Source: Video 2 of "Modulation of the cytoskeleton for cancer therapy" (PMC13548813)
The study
The author develops computer vision software that detects and tracks cytoskeletal features in live-cell movies, and uses it to measure microtubule dynamics and drug effects. One part asks whether inhibiting polo-like kinase 1 (PLK1) during anaphase changes microtubule polymerization in the spindle.

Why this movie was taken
It illustrates computational detection of growing microtubule ends in a dividing epithelial cell, probably a kangaroo rat cell. The grey signal is EB1ΔC-2xEGFP, a marker of growing microtubule plus ends, which appear as bright comets. The green dots are not fluorescence; they are presumably the software's detections, redrawn in each frame. The file has no caption. From the text and the matching figure, it is probably the early-anaphase cell imaged every 2 s for 2 min (60 frames). Whether PLK1 inhibitor (BI 2536, 250 nM) is present is not stated. Single panel; no clock or scale bar.

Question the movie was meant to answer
Where are growing microtubule ends detected in and around the mitotic spindle, and how do they change from frame to frame?

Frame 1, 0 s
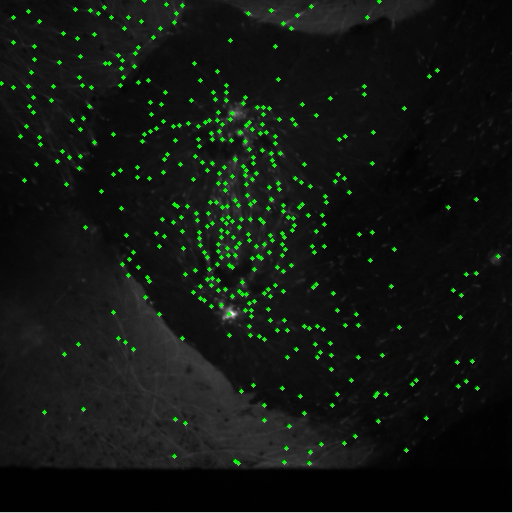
This dividing epithelial cell has built a bipolar spindle from microtubules that keep their minus ends near the two poles and grow and shrink at their plus ends. EB1 binds the newly added GTP-like tubulin at a growing plus end and soon loses its sites as the lattice matures. The EB1ΔC-2xEGFP comets therefore report growth only, leaving shrinking or paused microtubules unmarked. In anaphase, kinetochore fibres shorten and draw the chromatids poleward, while the overlapping midzone microtubules slide the poles apart and later organise cytokinesis. PLK1 acts at poles and midzone, so the study asks whether inhibiting it in anaphase alters polymerization; whether this cell is treated is not stated.

The cell appears to be in anaphase. Dark patches just inside each bright pole are probably separated chromatids excluding the marker, and no furrow is evident between them. Detected growing ends crowd the region between these masses, where streaks run along the pole-to-pole axis, so the midzone is actively polymerizing. Others radiate from the poles as asters toward the cell margin. The brighter neighbours, probably in interphase and expressing more marker, also contain detected ends. So do dimmer cells bordering the opposite flank, so the outermost ends there do not belong to this spindle. Since some faint comets carry no dot, the detections sample growth rather than count every end.

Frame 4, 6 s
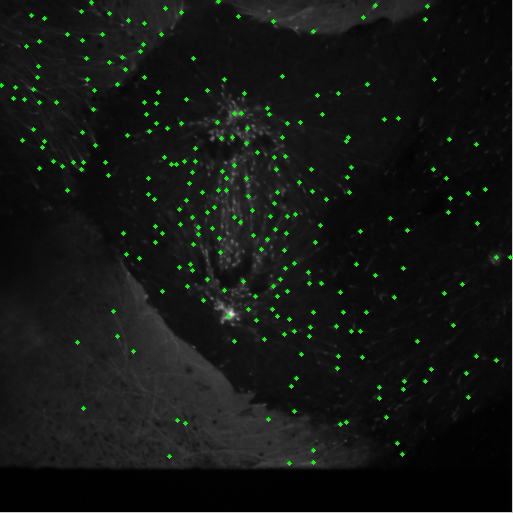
The spindle is still polymerizing throughout, although detections thin sharply between the poles at 6 s. Comets persist there without dots, crowding around both poles, beside the dark chromatid masses and in files along the midzone. The drop is therefore probably a change in detection, not a burst of catastrophe (the switch from growth to shrinkage); losing growing ends would have dimmed the comets too. Dot counts here cannot be read as polymerization rates or as a drug effect.

The uncovered comets show several parallel tracks between the chromatids, and thin files that skirt the lower mass toward its pole. This fits bundled interpolar microtubules with many ends growing at once, though still positions do not reveal which pole each comet came from. Comets between chromatids and poles probably mark non-kinetochore microtubules, since kinetochore-fibre plus ends mostly shorten in anaphase. Pole spacing and chromatid positions do not visibly change: in other mammalian cells, separation over six seconds is small, whereas individual plus ends grow much faster.

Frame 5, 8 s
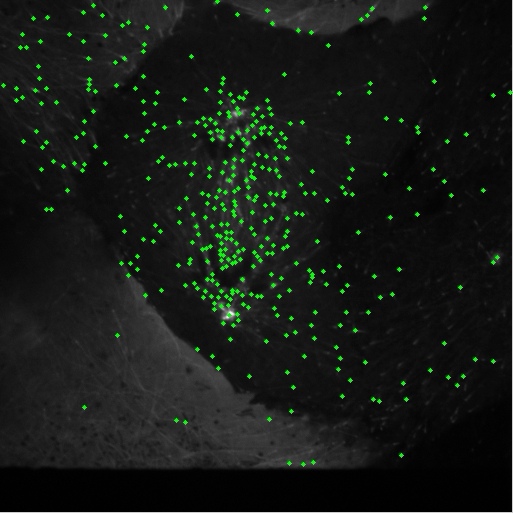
The astral microtubules are growing away from their poles toward the cortex. Around both poles, many isolated detections at 6 s have a likely partner at 8 s, displaced slightly outward. This is the direction expected with minus ends anchored near the poles, and the small step fits a plus end adding tubulin for two seconds.

Inside the spindle, detections return in large numbers over comets already present at 6 s, which strengthens the view that the earlier thinning was a lapse in detection. They fill the polar regions and the midzone but largely spare the chromatid masses. They pack most tightly on the midzone side of the lower mass. The ends there that could be linked from 0 to 8 s move away from those chromatids toward the equator, and those beside the upper mass do the reverse. Each half-spindle is therefore probably sending plus ends toward the other, with minus ends on its own side, either at the pole or on microtubules branching within the bundles; crowding still prevents pairing of most ends. Pole spacing does not visibly change.

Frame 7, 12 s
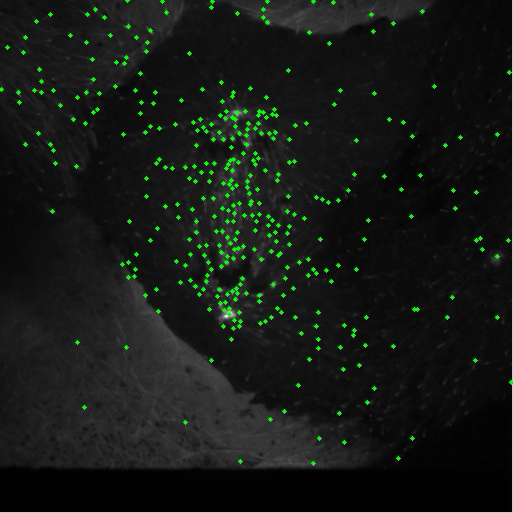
Individual astral microtubules are sustaining growth rather than switching to shrinkage every few seconds. Several isolated ends around the upper pole can be followed from 8 to 12 s, and they keep moving outward in small, similar steps. This strengthens the earlier two-frame pairing and suggests steady tubulin addition. Ends flanking the spindle, level with the upper chromatids and near the equator, also creep toward the lateral cortex. In other animal cells, such equatorial microtubules help position the furrow, but none is visible here.

Midzone microtubules are still polymerizing. Fewer ends are detected beside the lower chromatids at 12 s, but comets remain in the bundles, so missed detections or turnover could explain the loss. The few ends there that can be followed still move toward the equator, so the dense band against the lower mass is probably where growing ends enter the midzone rather than where they stop. Marker-bearing streaks skirt the sides of the mass, probably because packed chromatin obstructs microtubules. Pole spacing does not visibly change, so plus-end growth is much faster than any spindle elongation here.

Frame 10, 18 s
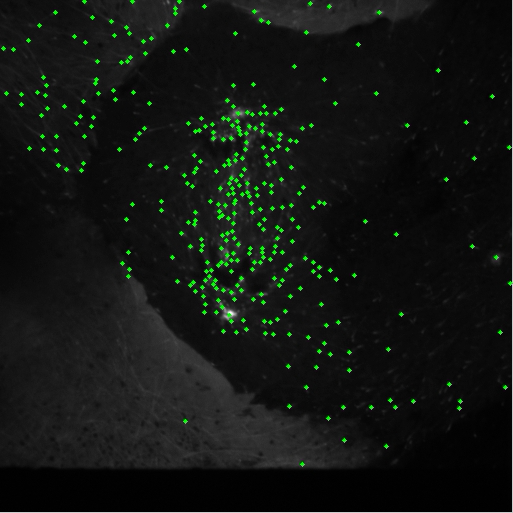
Growing astral microtubules keep extending for the full six seconds. At the upper-pole flank facing the neighbouring cell, two ends in a small file can be followed through the interval; they move outward in similar short steps, and a third is lost by 18 s. Ends beside the lower chromatids also creep outward. The poles stay put, so drift cannot explain this; tubulin addition probably does.

The neighbour beyond the upper pole gives an interphase comparison. Many of its ends advance together toward its border with the dividing cell, so its array is polarized toward that margin there, probably with minus ends nearer its centre.

By 18 s fewer ends are detected in the dividing cell's outer cytoplasm and in the dim cells beyond its opposite flank, but uncovered comets persist, so this is not clear evidence of slower polymerization. Some detections stay fixed, including one on a bright spot inside a dim neighbour. Fibres fan out from that spot, so it is probably the neighbour's centrosome rather than a growing end. The midzone remains crowded, and neither furrow nor chromatid movement is visible.

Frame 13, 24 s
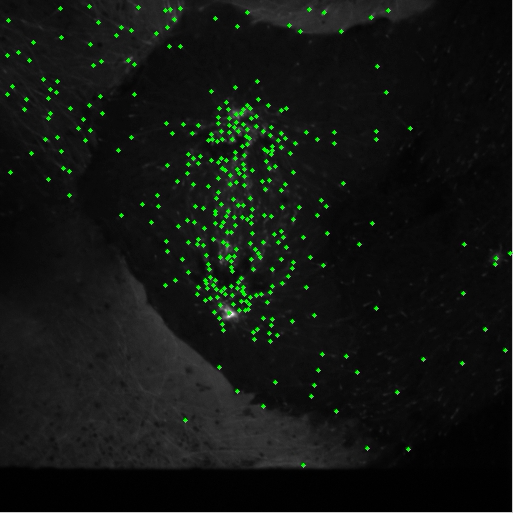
Growing ends keep advancing on both sides of the equator. On the flank toward the brighter cells, several stay traceable at 24 s and have crept toward the lateral cortex in small, unequal steps; on the opposite flank, a small cluster spreads slightly outward. These microtubules are still adding tubulin without a visible shared switch to shrinkage. Beside the upper pole, only the leading end of the earlier file is still detected. The others may have undergone catastrophe, left focus or been missed.

Around the lower chromatids, a curved file of ends becomes clearer, running from near the pole around the side of the mass toward the equator. This supports the idea that microtubules bend past packed chromatin, although crowding hides each end's direction. Detections also become denser between these chromatids and their pole and sparser on the midzone face; turnover or uneven detection could explain this, so it is not evidence of altered polymerization. Pole spacing remains steady, and no furrow is visible.

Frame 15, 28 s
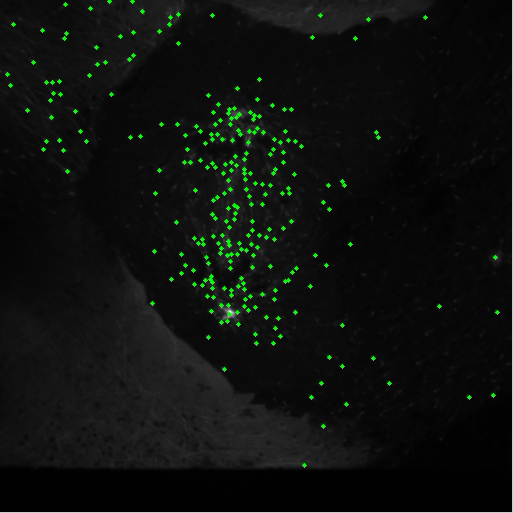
Astral microtubules at both poles are still elongating toward the cortex. Beyond the lower pole, away from the chromatids, a small group of ends can be followed from 24 to 28 s, and each creeps outward. This extends the evidence for sustained growth to the lower aster. On the flank of the upper pole nearest the brighter neighbour, two ends also move laterally in steady steps. Tubulin addition probably drives both, because the poles stay put.

Around the lower chromatids' side, the curved file remains detectable but has become sparser. Detections thin again by 28 s, across the spindle and outer cytoplasm and also in the neighbouring cell. Undotted comets still line parallel midzone tracks, so missed detections are more likely than widespread catastrophe.

The shift at 24 s toward the lower pole has largely reversed: ends are again denser on the midzone face of the lower mass. It was therefore probably fluctuation, not a lasting redistribution of growth. Neither pole separation nor furrowing is visible.

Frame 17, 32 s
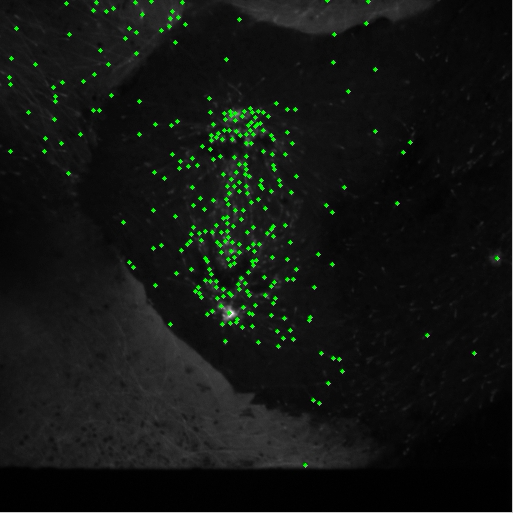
Astral microtubules keep growing toward the cortex at fairly steady rates. On the upper-pole flank facing the brighter neighbour, two ends move directly away from the spindle from 28 to 32 s; on the opposite flank, a pair of ends does the same. At the equator and level with the lower chromatids, several ends also advance outward, some more slowly. The slower ones may be adding tubulin more slowly or growing partly out of the focal plane.

Growing ends are now detected more densely around the upper pole, forming a row along the poleward face of its chromatids. This probably marks new microtubules nucleated at the pole and growing toward chromatin, but comets also look clearer at 32 s, so better focus or detection could account for it. Undotted comets trace curved arcs bulging outward at the equator, consistent with microtubules skirting the chromatids. Pole spacing is unchanged and no furrow is visible.

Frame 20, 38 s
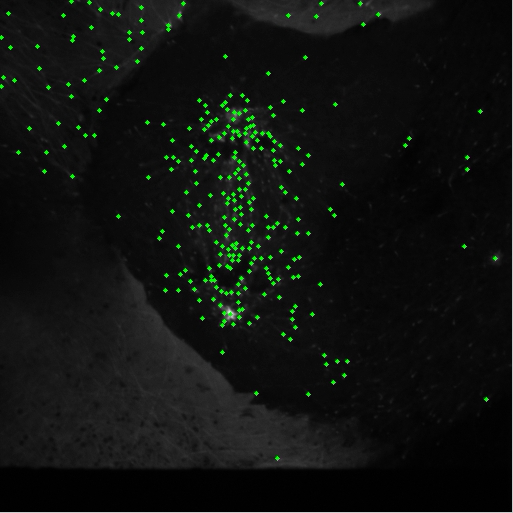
The lower aster is sustaining growth well out into the peripheral cytoplasm. In the group of ends between the lower pole and the far margin, three can be followed from 32 to 38 s, all creeping away from the pole. At the equator, a pair also moves together toward the lateral cortex. Near the border with the bright neighbour beside the lower chromatids, one end edges outward and then vanishes by 38 s. It may have stopped growing at the cortex, though a missed detection is equally possible.

Ends now outline the poleward face of the lower chromatids in a clearer curve, consistent with dense chromatin limiting microtubule entry. The dense patch at the upper pole has loosened, with ends spread outward and around the chromatids' side. It was probably fluctuating detection or turnover, not a lasting rise in nucleation. Midzone detections form a narrower axial column, but undotted comets remain alongside. Pole spacing is unchanged and no furrow is visible.

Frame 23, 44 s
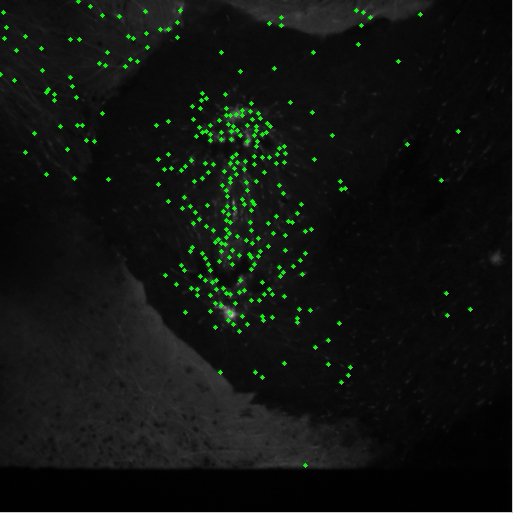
The upper aster is growing toward the polar cortex as well as sideways. Beyond the upper pole, three isolated ends can be followed from 38 to 44 s, each moving away from the pole; at the side of the upper chromatids, two others advance laterally in similar steps. In the lower aster's peripheral group, one end moves steadily outward while two neighbours creep more slowly. Nearby microtubules therefore need not advance alike, perhaps because of local differences in tubulin addition, obstruction or tilt out of focus.

The dense midzone cluster beside the lower chromatids thins by 42 s and partly refills by 44 s, while undotted comets persist there; a bright axial streak near the equator also lacks dots at 44 s. Missed detections probably explain much of this. The fixed spot in the dim neighbour, probably its centrosome, supports that reading: it remains visible but loses its dot, so dot loss need not mean catastrophe. Pole spacing is unchanged and no furrow is visible.

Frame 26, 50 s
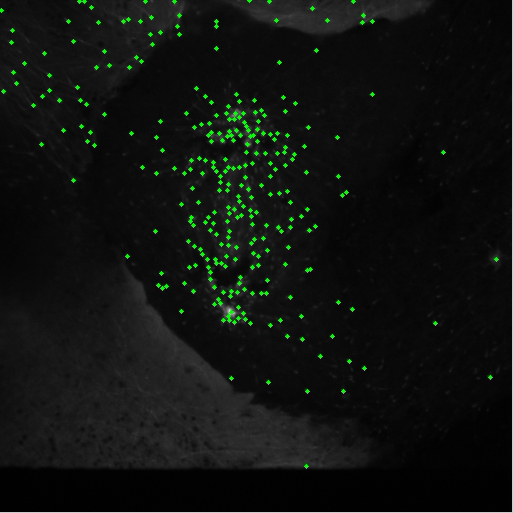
Astral microtubules from the two halves of the cell are growing toward the same stretch of equatorial margin. On the flank away from the brighter neighbours, an end from the upper half advances outward and toward the equator from 44 to 50 s, while several from the lower half advance outward and slightly toward it from the other side. Opposed travel rules out drift and fits two asters converging there, though the minus ends are not visible. In other animal cells such overlaps can recruit furrow-positioning signals; no furrow is visible yet. Farther out, three ends sit at the corner where this cell meets a dim neighbour: one creeps toward the upper pole's level and a close pair toward the lower pole's. They may belong to either cell, so they say little about the asters.

Elsewhere growth stays steady. One end beside the upper pole advances toward the brighter neighbour, and ends beside the lower chromatids also move outward, some more slowly.

The fixed spot in the dim neighbour regains its dot by 46 s and keeps it, supporting the view that dot loss can be a detection lapse. Midzone detections spread more loosely by 50 s while comets persist there. Pole spacing is unchanged.

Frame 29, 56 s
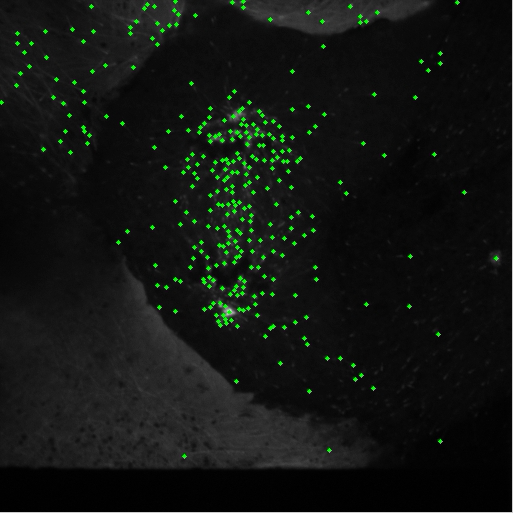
The two asters are still converging on the equatorial margin. On the flank away from the brighter neighbours, the end from the upper half keeps advancing outward and toward the lower pole's level through 56 s, while two ends from the lower half advance outward and toward the upper pole's level. Opposed ends thus come close together in the same strip of cytoplasm, which supports convergence there, although their minus ends remain unseen. The separate pair at the corner with the dim neighbour hardly moves: one stays put through 56 s and its partner is lost. It may be paused, growing out of focus or in the other cell.

The lower aster keeps adding tubulin steadily: two ends in its peripheral group, far from the pole, creep outward through 56 s. Beside the upper pole, an end already followed earlier continues toward the brighter neighbour, with larger steps near the end of the interval.

In the midzone, detections again form a dense axial column. An undotted streak beside the upper chromatids persists from 54 to 56 s, more like several ends in a bundle than one travelling comet. The chromatid masses remain sparsely marked, pole spacing is unchanged and no furrow is visible.

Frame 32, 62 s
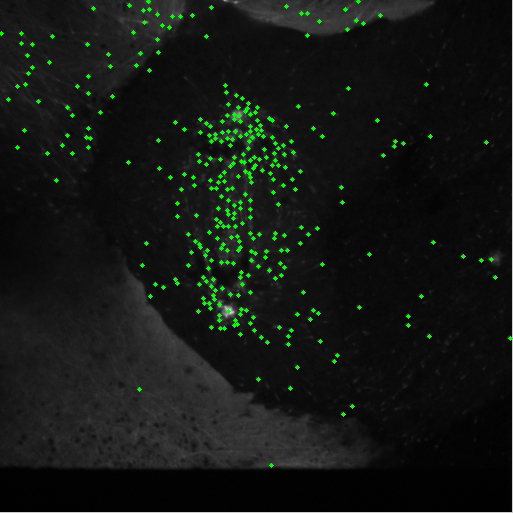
Astral microtubules flanking the spindle keep growing toward the lateral cortex. On the flank away from the bright neighbours, several ends between the equator and the lower chromatids step outward together from 58 to 62 s. On the opposite flank, one level with the upper chromatids creeps outward throughout. Others beside the lower chromatids barely move, so growth remains uneven, or these detections may be false.

Midzone bundles are also still polymerizing. The streak that lacked dots near the upper chromatids lines up with a straight axial file of detections at 58–62 s, strengthening the idea of several ends growing along one bundle. Beside the lower chromatids, detections again follow a curved streak toward the pole.

At the fixed spot in the dim neighbour, detections on the side facing the spindle shift slightly away from the spot between 60 and 62 s. This fits microtubules growing out from that cell's centrosome, so not every dot there need be a stationary one. Pole spacing is unchanged, and no furrow is visible.

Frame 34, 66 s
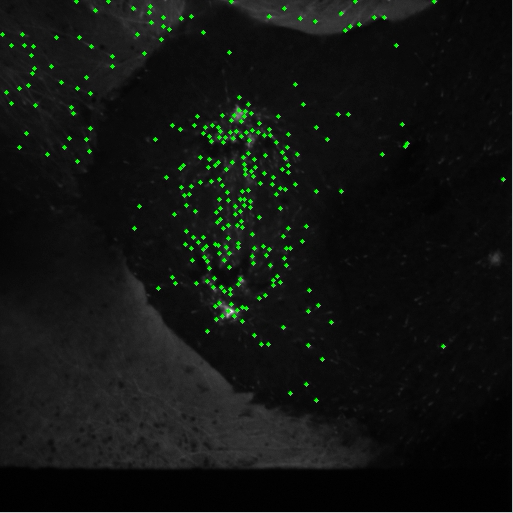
Astral microtubules keep elongating toward the cortex, but not all at one rate. Beside the upper chromatids, three ends on one flank step outward together from 62 to 66 s, and others on the opposite flank do the same; with the poles fixed, steady tubulin addition is the likely cause. Beyond the lower pole, one end creeps outward while a neighbour seems to cover several times that distance, though this fast track could be a mismatch between two microtubules.

Near the border with the bright neighbour beside the lower chromatids, three ends lie in a file. The trailing one still creeps outward, while the two nearest the margin are lost by 66 s. Catastrophe at the cortex would fit, but detections also thin around the lower pole and in the outer cytoplasm, where comets persist, so missed detections are equally possible.

Midzone streaks persist with fewer dots. Pole spacing is unchanged and no furrow is visible.

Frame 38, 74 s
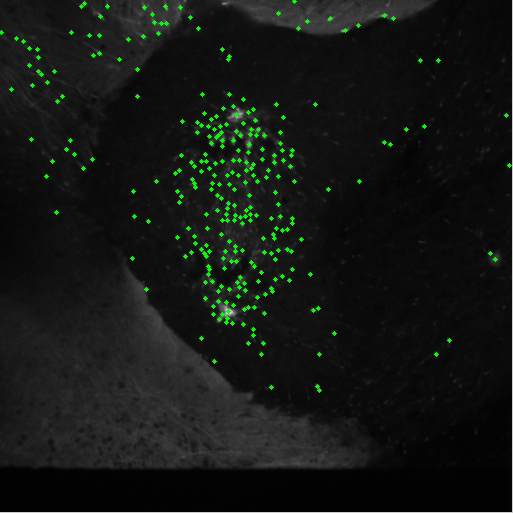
Growing ends are again tracing opposite paths beside the spindle equator. On the flank facing the bright neighbours, one astral end advances from 66 to 74 s toward the upper pole's level, in similar steps nearly parallel to the spindle. On the opposite flank, two nearby ends diverge as they creep outward: the faster veers toward the lower pole's level and is lost by 74 s, while the slower veers toward the upper. This adds to the case that the two asters meet near the equator, though the ends' origins remain unseen.

Growth elsewhere is less sustained. An end beside the upper chromatids steps outward until 70 s, then disappears, while one beside the lower pole slows and stalls, perhaps pausing or leaving focus.

By 74 s midzone detections crowd several parallel tracks near the equator, as antiparallel overlap would predict, but undotted comets lie just below, so the grouping may reflect detection. Pole spacing is unchanged and no furrow is visible.

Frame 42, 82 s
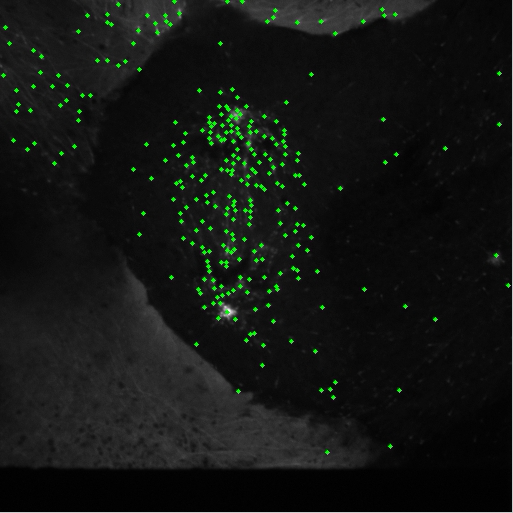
Equatorial astral microtubules continue to add tubulin. On the flank facing the bright neighbours, one end can be followed from 74 to 82 s, creeping toward both the cortex and the upper pole's level in similar small steps. This path fits an origin in the lower aster, although its minus end is unseen. Two ends beyond the lower pole also move outward, whereas one level with that pole barely advances.

At the border beside the lower chromatids, an end stays put through 78 s and is lost by 80 s. It may have stopped growing at the cortex, but a false or missed detection is equally possible.

The equatorial crowding noted at 74 s dissolves by 76 s, so it is weak evidence for a local overlap zone. Instead, detections repeatedly line axial streaks reaching toward the lower chromatids, consistent with several ends growing along persistent midzone bundles. Pole spacing is unchanged and no furrow is visible.

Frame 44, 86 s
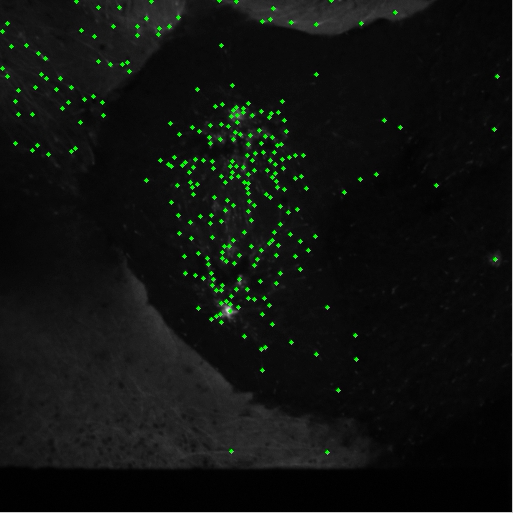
Astral microtubules from both halves of the spindle keep adding tubulin at a fairly steady pace. From 82 to 86 s, one end beyond the side of the upper pole and another level with the lower pole step outward about equally, both on the flank away from the bright neighbours. On the opposite flank, an end between the upper chromatids and the equator also creeps toward the lateral cortex. In contrast, one detection beyond the lower pole stays put, and most of a peripheral cluster is lost by 84 s. Pausing, catastrophe or missed detection could each explain this; the fixed spot in the dim neighbour again loses its dot at 84 s and regains it by 86 s.

By 86 s growing ends are detected most densely along the midzone face of the upper chromatids and sparsely at the equator. Parallel streaks remain there without dots, so the midzone bundles are probably still polymerizing, and this need not mean growth has shifted. Pole spacing is unchanged and no furrow is visible.

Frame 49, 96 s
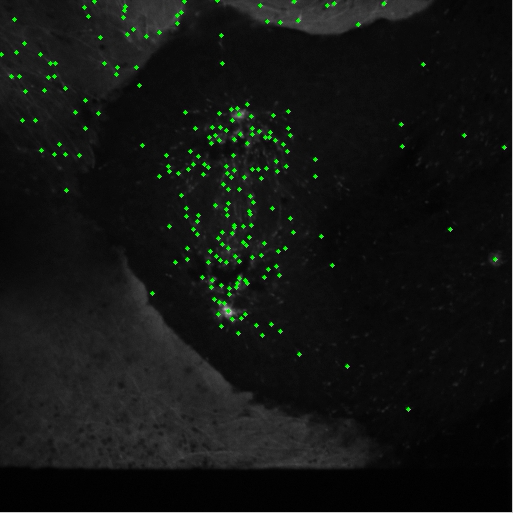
Astral plus ends beside the dividing chromatids are growing without interruption for at least ten seconds. On the flank away from the bright neighbours, one end level with the upper chromatids can be followed from 86 to 96 s, stepping laterally by similar amounts each time. Another near the equator creeps the same way, despite one missed detection. With the poles steady, this fits sustained tubulin addition with little interruption by catastrophe.

Beyond the upper pole, one end advances toward the polar cortex from 92 to 96 s, starting beside a detection that stays put until it is lost by 96 s; the stationary one may be a paused end or a false detection.

In the midzone, a straight axial file of ends recurs along one line from 88 to 96 s while individual detections change. This strengthens the case for a persistent bundle with several growing ends. Undotted arcs of comets still bow around the equator, so the fewer detections by 96 s need not mean slower polymerization. No furrow is visible.

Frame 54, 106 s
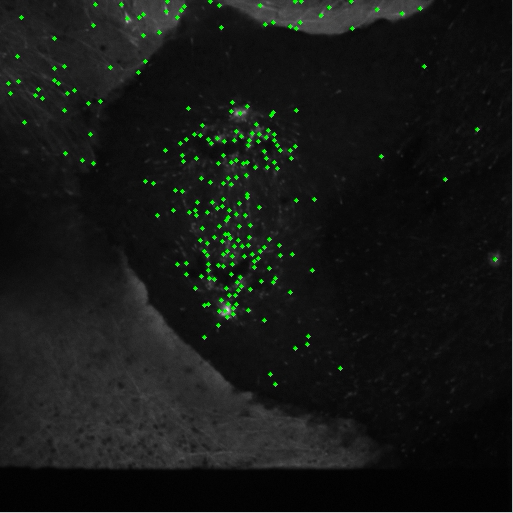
Astral microtubules near the equator are still growing, in directions that suggest the two asters overlap. On the flank facing the bright neighbours, a close pair creeps toward the upper pole's level from 100 s; one is lost by 106 s, while the other bends slightly outward. This path fits an origin in the lower aster and adds support for interdigitation, although the minus ends remain unseen. On the opposite flank, one end steps toward the lateral cortex from 98 to 104 s, then disappears.

At the border beside the lower chromatids, two ends in succession move slightly toward the margin and vanish within about four seconds. Repetition makes the cortex a more plausible site for growth to end, though missed detection remains possible.

In the midzone, streaks without dots at 100 s persist as detections crowd toward the lower chromatids by 104–106 s. Growth along bundles therefore probably continues without a real shift. Pole spacing is essentially unchanged and no furrow is visible.

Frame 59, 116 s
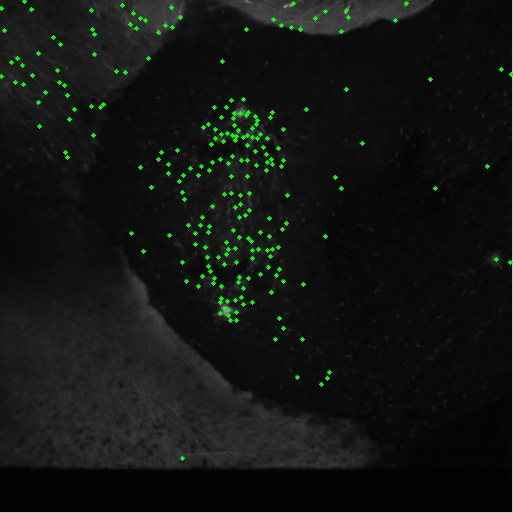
Astral microtubules are still growing steadily toward the lateral cortex nearly two minutes into the recording. On the flank away from the bright neighbours, one end beside the lower chromatids can be followed from 106 to 116 s, stepping outward throughout. A second, farther out, advances until 112 s, barely moves by 114 s and then disappears; it may have paused before catastrophe, or simply been missed. On the opposite flank, a file of three ends near the upper chromatids steps outward together from 112 s, and two remain by 116 s, suggesting neighbouring microtubules adding tubulin at similar rates.

In the midzone, ends line several parallel axial tracks at 110 s, again supporting persistent bundles with many growing ends. By 116 s detections are sparse at the equator, but undotted streaks remain there, so growth has probably not stopped. Denser detections between the upper pole and its chromatids may likewise be fluctuation. Compared with 0 s, pole spacing is within about 2% and no furrow is visible, but the pole-to-pole axis has slowly turned by two to three degrees. The poles have moved sideways in opposite directions, probably through small unequal pulls on the asters, although a slight turn of the whole field contributes.

